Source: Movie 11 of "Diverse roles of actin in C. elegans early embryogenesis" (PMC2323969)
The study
The authors use RNAi and live imaging to study filamentous actin (F-actin) in the early Caenorhabditis elegans embryo. They deplete polarity proteins or actin regulators one at a time and compare cortical F-actin with that in untreated embryos during the first cell cycle.

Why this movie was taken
It is the profilin case in that series. The embryo comes from a mother treated with RNAi against pfn-1, the profilin gene essential for embryogenesis; profilins bind actin and can affect its dynamics. The strain carries GFP::MOE (green), GFP fused to the F-actin binding domain of Drosophila Moesin, which labels F-actin. By the general methods, the cortex was imaged by spinning disk confocal with a 63x objective, as 7 planes 1 µm apart every 10 s, shown as maximum projections. There is one panel, with no printed clock or scale bar; playback timing and the embryo's orientation are not stated.

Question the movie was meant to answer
When profilin is depleted, what do F-actin structures at the cortex look like, and how do their form and distribution change over time?

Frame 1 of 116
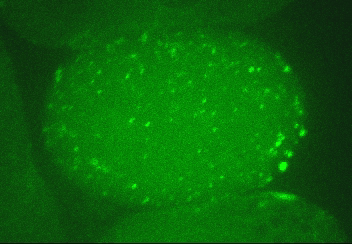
The cell is a one-cell C. elegans embryo, with parts of neighbouring embryos pressed against it. Beneath its membrane lies the actomyosin cortex. In untreated embryos this is a contractile network of filaments and brighter foci; after fertilization, a cue from the sperm centrosome weakens contractility at the future posterior, and the network flows anteriorly, ruffling the surface and helping to carry the anterior PAR proteins. Profilin feeds this network: it loads actin monomers with ATP and delivers them to growing barbed ends, especially those held by formins such as CYK-1. Depleting PFN-1 therefore tests which F-actin structures can form and reorganize when that supply fails.

At the start, the cortex holds F-actin mostly as small, separate puncta and a few short rods, with no continuous meshwork linking them. GFP::MOE also gives a strong diffuse haze, probably unbound probe in the cytoplasm; the study's untreated embryo shows a similar haze, so it says nothing about how many filaments remain. The surface is smooth, without ruffles or a furrow, so no strong contraction is evident. Puncta are spread over the whole cortex, but larger, brighter ones cluster at one end. That could be early asymmetry, or the largest spot could be a polar body, which would mark the anterior; one frame cannot decide. The remaining puncta may be Arp2/3-nucleated patches, which often depend less on profilin: few such puncta are seen in the study's arx-1(RNAi) embryo, and C. elegans oocytes make Arp2/3-rich F-actin puncta that lack CYK-1 (PMC9477739).

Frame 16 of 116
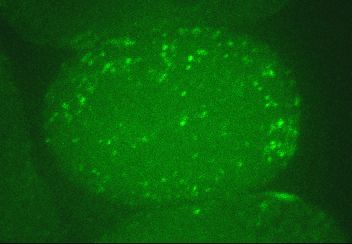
Even with profilin depleted, the cortex keeps remodelling its F-actin, but it builds clusters rather than a meshwork. At the end that began with the brightest puncta, these gather into a large aggregate as the nearby surface flattens slightly, then spread into short streaks and break up into smaller puncta. Because the largest spot does not persist as a discrete body, my polar body suggestion now looks unlikely; it was probably cortical F-actin.

Elsewhere, puncta change position and brightness from one moment to the next, and some line up in short chains along one flank. Myosin II could be pulling residual filaments together locally, with too little connection to carry the tension across the cell; local assembly and disassembly could look the same, and myosin is not labelled. No sustained flow toward either end is evident, so the axis remains unassigned. The cytoplasmic haze dims, probably through bleaching, so it need not mean that F-actin is being lost.

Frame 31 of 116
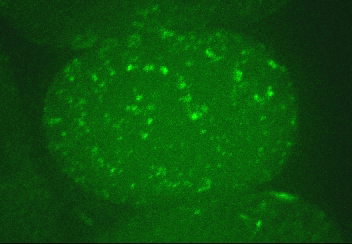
Without profilin, the cortex makes F-actin assemblies that form and dissolve without maturing into a network. Soon after the interval begins, compact clumps and short chains appear across the middle cortex, which had held few puncta. They rearrange, one chain bending into a hook, then largely disappear before new clumps line up in a broken arc. If each frame is one 10 s time point, this cycle takes about two minutes, with individual clumps changing within tens of seconds. Local pulses of RhoA-driven assembly and myosin contraction, known from untreated zygotes, could produce this, with too few long filaments to link one clump to the next.

The dense group at one end thins out, leaving only scattered puncta there, so that enrichment was transient and now looks like weak evidence for an established polarity axis. Puncta show no coherent drift toward either end, and the surface stays smooth with no furrow, consistent with contraction that remains local.

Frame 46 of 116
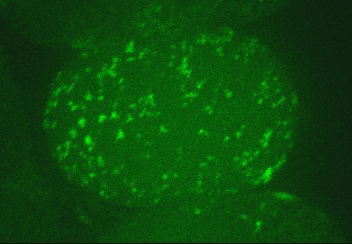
The profilin-depleted cortex now assembles more F-actin, but still as separate patches. GFP::MOE puncta multiply over most of the surface, and in the middle cortex the hooked chain loosens into a lacy cluster that persists for several frames before breaking into scattered fragments. The neighbouring embryo's bright structures barely change meanwhile, so a focus shift is an unlikely explanation. Short filaments probably become locally linked and then come apart through turnover or contraction.

By the end, coarse puncta crowd the end opposite the one that began brightest: the third of the embryo there rises from about a quarter to more than two fifths of the clumped F-actin signal. The end that began brightest regains only short streaks, the brightest near the contact with the neighbour. These streaks suggest that some filaments can still align or bundle. Enrichment has thus changed ends, which argues against a settled polarity axis, and I cannot follow puncta flowing into either region. The streaked end also bulges slightly and then rounds up again, so the surface is no longer entirely smooth; a brief local imbalance of cortical tension could do this, but no furrow forms.

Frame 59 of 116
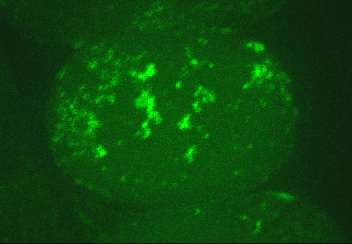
The profilin-depleted cortex concentrates its F-actin into fewer, larger and brighter clumps, first at one end and then in the middle. The many small puncta thin out over the middle and along the flank beside the neighbour, where the aligned streaks dissolve. Meanwhile patches crowd the end opposite the one that began brightest, until that third of the embryo holds about half of the clumped F-actin. This looks like an anterior cap for a moment, but it lasts only a minute or so if each frame is 10 s. At the other end a small bulge returns, with F-actin at its tip, and rounds up again.

Large clumps then appear across the middle cortex, changing shape and place within a couple of frames. By the end, two broken rows cross the middle, and the middle third holds most of the F-actin while the crowded end has lost its lead.

Local pulses of actin assembly and myosin II contraction probably gather short filaments into each clump, but sites change too fast here to separate movement from new assembly. The crosswise rows might be a failed attempt at a contractile band, but no furrow accompanies them. No meshwork links the clumps.

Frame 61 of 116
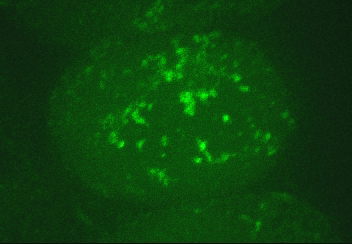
The profilin-depleted cortex first draws its F-actin into still tighter clusters: in one step, the two crosswise rows in the middle compact into dense, bright clumps, while smaller patches beside and below them fade or disappear. Myosin II pulling short, locally linked filaments together could explain this, although new assembly at the same sites would look similar.

In the next step both rows are gone, replaced by dimmer patches and short chains scattered over the middle cortex, and the dense group at the left end has vanished. I would not read all of this as turnover. The embryo's rim and the neighbour's contact streak fade together, though neighbouring structures keep their positions, so refocusing toward the near surface, perhaps with a pause, probably contributes. The emptied ends therefore do not show F-actin loss there.

The rows' tightening fits local contraction, but no furrow followed, and their disappearance weakens my suggestion of a failed contractile band. A continuous meshwork is still absent.

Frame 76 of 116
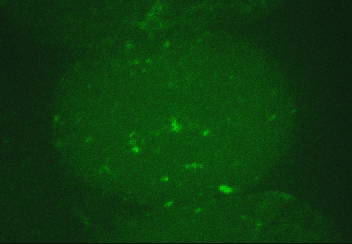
The profilin-depleted cortex loses most of its large F-actin clumps, then builds only a few at a time, at changing sites. The middle cortex thins within two frames, leaving a loose, broken ring whose brightest parts are two elongated clumps. Over the next few frames the ring appears to tighten into a lacy arc, off-centre, while most of the surface lies bare. The arc then breaks into patches scattered between its former site and the flank away from the contact streak, and within two frames clusters sit on that flank, about a quarter of the embryo's length away. The patches in between could be material in transit or new assembly along the way; at 10 s per frame these cannot be told apart. After a nearly bare moment, a few compact clumps return in the half near the contact streak.

The cytoplasmic haze persists and the neighbour's structures hold position, so bleaching or refocusing alone is unlikely to explain the loss. Probably local assembly still fires, but less often or less strongly. Cortical F-actin also fades just before first cleavage in the study's untreated embryo, so a cell-cycle drop is possible, but the stage is not visible here. No cap, furrow or meshwork forms.

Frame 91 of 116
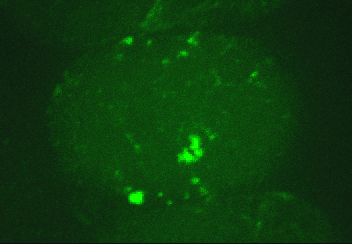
The profilin-depleted cortex builds F-actin strongly again, now packed into a few dense clumps while most of the surface stays nearly bare. In the middle cortex, toward the flank with the contact streak, scattered patches give way to a broken arc, which collapses over two or three frames. Beside it a round clump holds nearly the same place for three frames. A larger mass then stands a tenth of the embryo's length away, probably formed from this clump and nearby patches. That mass persists for at least six frames (about a minute, if each is one time point): it shifts along the flank, gains a chain trailing toward the embryo's middle, then draws back along the chain's path as a lobed clump. Myosin II drawing linked filaments together would fit both compactions, though turnover at neighbouring sites could look similar.

In the last frames a second round clump appears on the same flank and starts moving away from the first. Assembly without profilin can therefore still be strong locally, and some clumps now last long enough to be followed, perhaps because few sites share the available actin. Most clumps favour one flank rather than an end, with small ones on the opposite flank, and neither a meshwork nor a furrow forms.

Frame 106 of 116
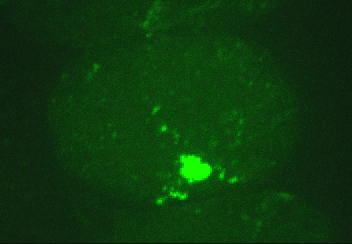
The profilin-depleted cortex now gives its clearest sign of contraction, condensing F-actin from a broad, broken ring into one mass. At first clumps rearrange: the middle cluster splits into a chain that briefly crosses the embryo, while the round clump on the flank moves farther toward the end opposite the one that began brightest, then spreads into a row and fades. Two compact clumps remain. An open loop of clumps and chains next appears, more than a third of the embryo's length across, as the local F-actin signal rises by about three quarters in one frame. Two frames later (about 20 s, if each is one time point) a dense clump with a curved tail lies inside its former outline, and soon a single mass, the largest yet, remains with a few trailing fragments.

While the loop's spread halves, its total signal changes little, although the brightest parts reach the display limit. That favours gathering of existing filaments over new assembly, so rapid assembly builds the loop and myosin II pulling on linked filaments probably closes it. Chains apparently can link clumps over larger distances, though briefly. This loop lies on one face rather than encircling the cell, and no furrow forms, so it is unlikely to be a cytokinetic ring.

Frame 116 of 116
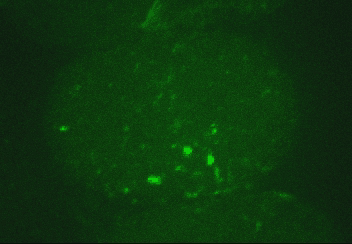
The profilin-depleted cortex moves its largest F-actin mass as a unit, then dismantles it. The mass tightens into a two-lobed body and travels along the flank toward the end that began brightest, covering about a quarter of the embryo's length in five frames (about 50 s, if each is one time point). It shrinks on the way, stalls near the edge, breaks down and is gone by the end. A small clump beside it, and patches just behind it, shift the same way for a few frames, whereas puncta farther off show no consistent drift. The motion is therefore local, perhaps a patch of cortex pulled by unbalanced tension from myosin II, rather than a cortex-wide flow. Assembly at the leading side could also advance the mass, but it trails no thin tail like the actin comets filmed in this strain.

As it dissolves, small patches appear across the middle cortex near the same flank and a few compact clumps brighten, possibly reusing released actin. The cortex thus ends still cycling through assembly, compaction and loss, without building a continuous meshwork, a stable cap or a furrow in this movie.

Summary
In an untreated zygote, profilin supplies ATP-actin to growing filaments, and myosin II contracts the cortical network to drive flow and ruffling. Here, with PFN-1 depleted, the cortex kept making and removing F-actin, but as isolated assemblies. Times assume 10 s per frame, about 19 min in all.

Small puncta and short rods dotted the cortex at frame 1 (0 min). Clumps and chains then formed and dissolved over one to two minutes (frame 31, 5 min) and multiplied. F-actin crowded one end for about a minute (around frame 53, 9 min), opposite the end that began brightest, then gathered into large clumps in the middle (frames 59–60, 10 min). After a sparse period (to frame 76, 12.5 min), assembly resumed in fewer, denser clumps, some lasting a minute or more (frame 91, 15 min). A broken ring condensed into one mass by frame 106 (17.5 min), which travelled along one flank and disappeared, leaving a few compact clumps at frame 116. Myosin II probably drove the compaction, though it was not labelled; in the study's nmy-2(RNAi) movie puncta stay small and do not gather into such clumps. The surface changed shape only slightly, and no furrow formed.

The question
The movie clearly shows that cortical F-actin under profilin depletion takes the form of puncta, clumps, short streaks and brief chains, without a continuous meshwork (frames 1, 31, 61, 91, 116). Over time these become fewer and larger: separate bodies fall from about 95 to 50 between frames 46 and 60, before the probable refocusing near frame 61. Their distribution keeps changing: enrichment at the ends is transient, and no stable cap or sustained flow toward one end appears.

The study's untreated embryo shows what is missing. Its anterior F-actin is also patchy, but includes many elongated streaks; it makes a deep pseudocleavage furrow, holds an anterior cap for several minutes and cleaves within about 12 min at the same assumed frame rate. The profilin-depleted cortex lacks this sustained organization, rather than obviously lacking F-actin. One embryo of each kind, unknown stage and orientation here, bleaching and refocusing limit any comparison of amounts.

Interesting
1. F-actin coarsens from many puncta (frame 46) to a few dense clumps (frames 60, 91). Sites may compete for limited actin, or myosin may merge them. In normal zygotes a RhoA pacemaker is proposed to keep the cortex from collapsing into a few moving contractile regions (PMC5354522); loss of that control without profilin is a guess. The coarsening is clear, the cause uncertain. Imaging labelled myosin and active RhoA, and partially depleting NMY-2 alongside PFN-1, could separate these.

2. Masses travel: one clump moves along a flank toward one end (frames 90–94), and the largest crosses about a quarter of the embryo's length toward the other in roughly 50 s (frames 106–111). Only F-actin close to the largest mass moves with it. It may be pulled by unbalanced tension or advance by assembly at its front. I am fairly sure of the displacement, less of the mechanism. Photoconverting F-actin in the mass would show whether its material travels; laser cuts ahead of or behind it would test tension.

3. The neighbouring embryo's contact streak holds its place throughout, while this cortex turns over; it dims in step with the cytoplasmic haze, as bleaching would predict. Contact or a different stage may stabilize F-actin; the neighbour's stage and depletion are unknown, so I am unsure. Photobleaching recovery in staged embryos, touching and isolated, would test this.

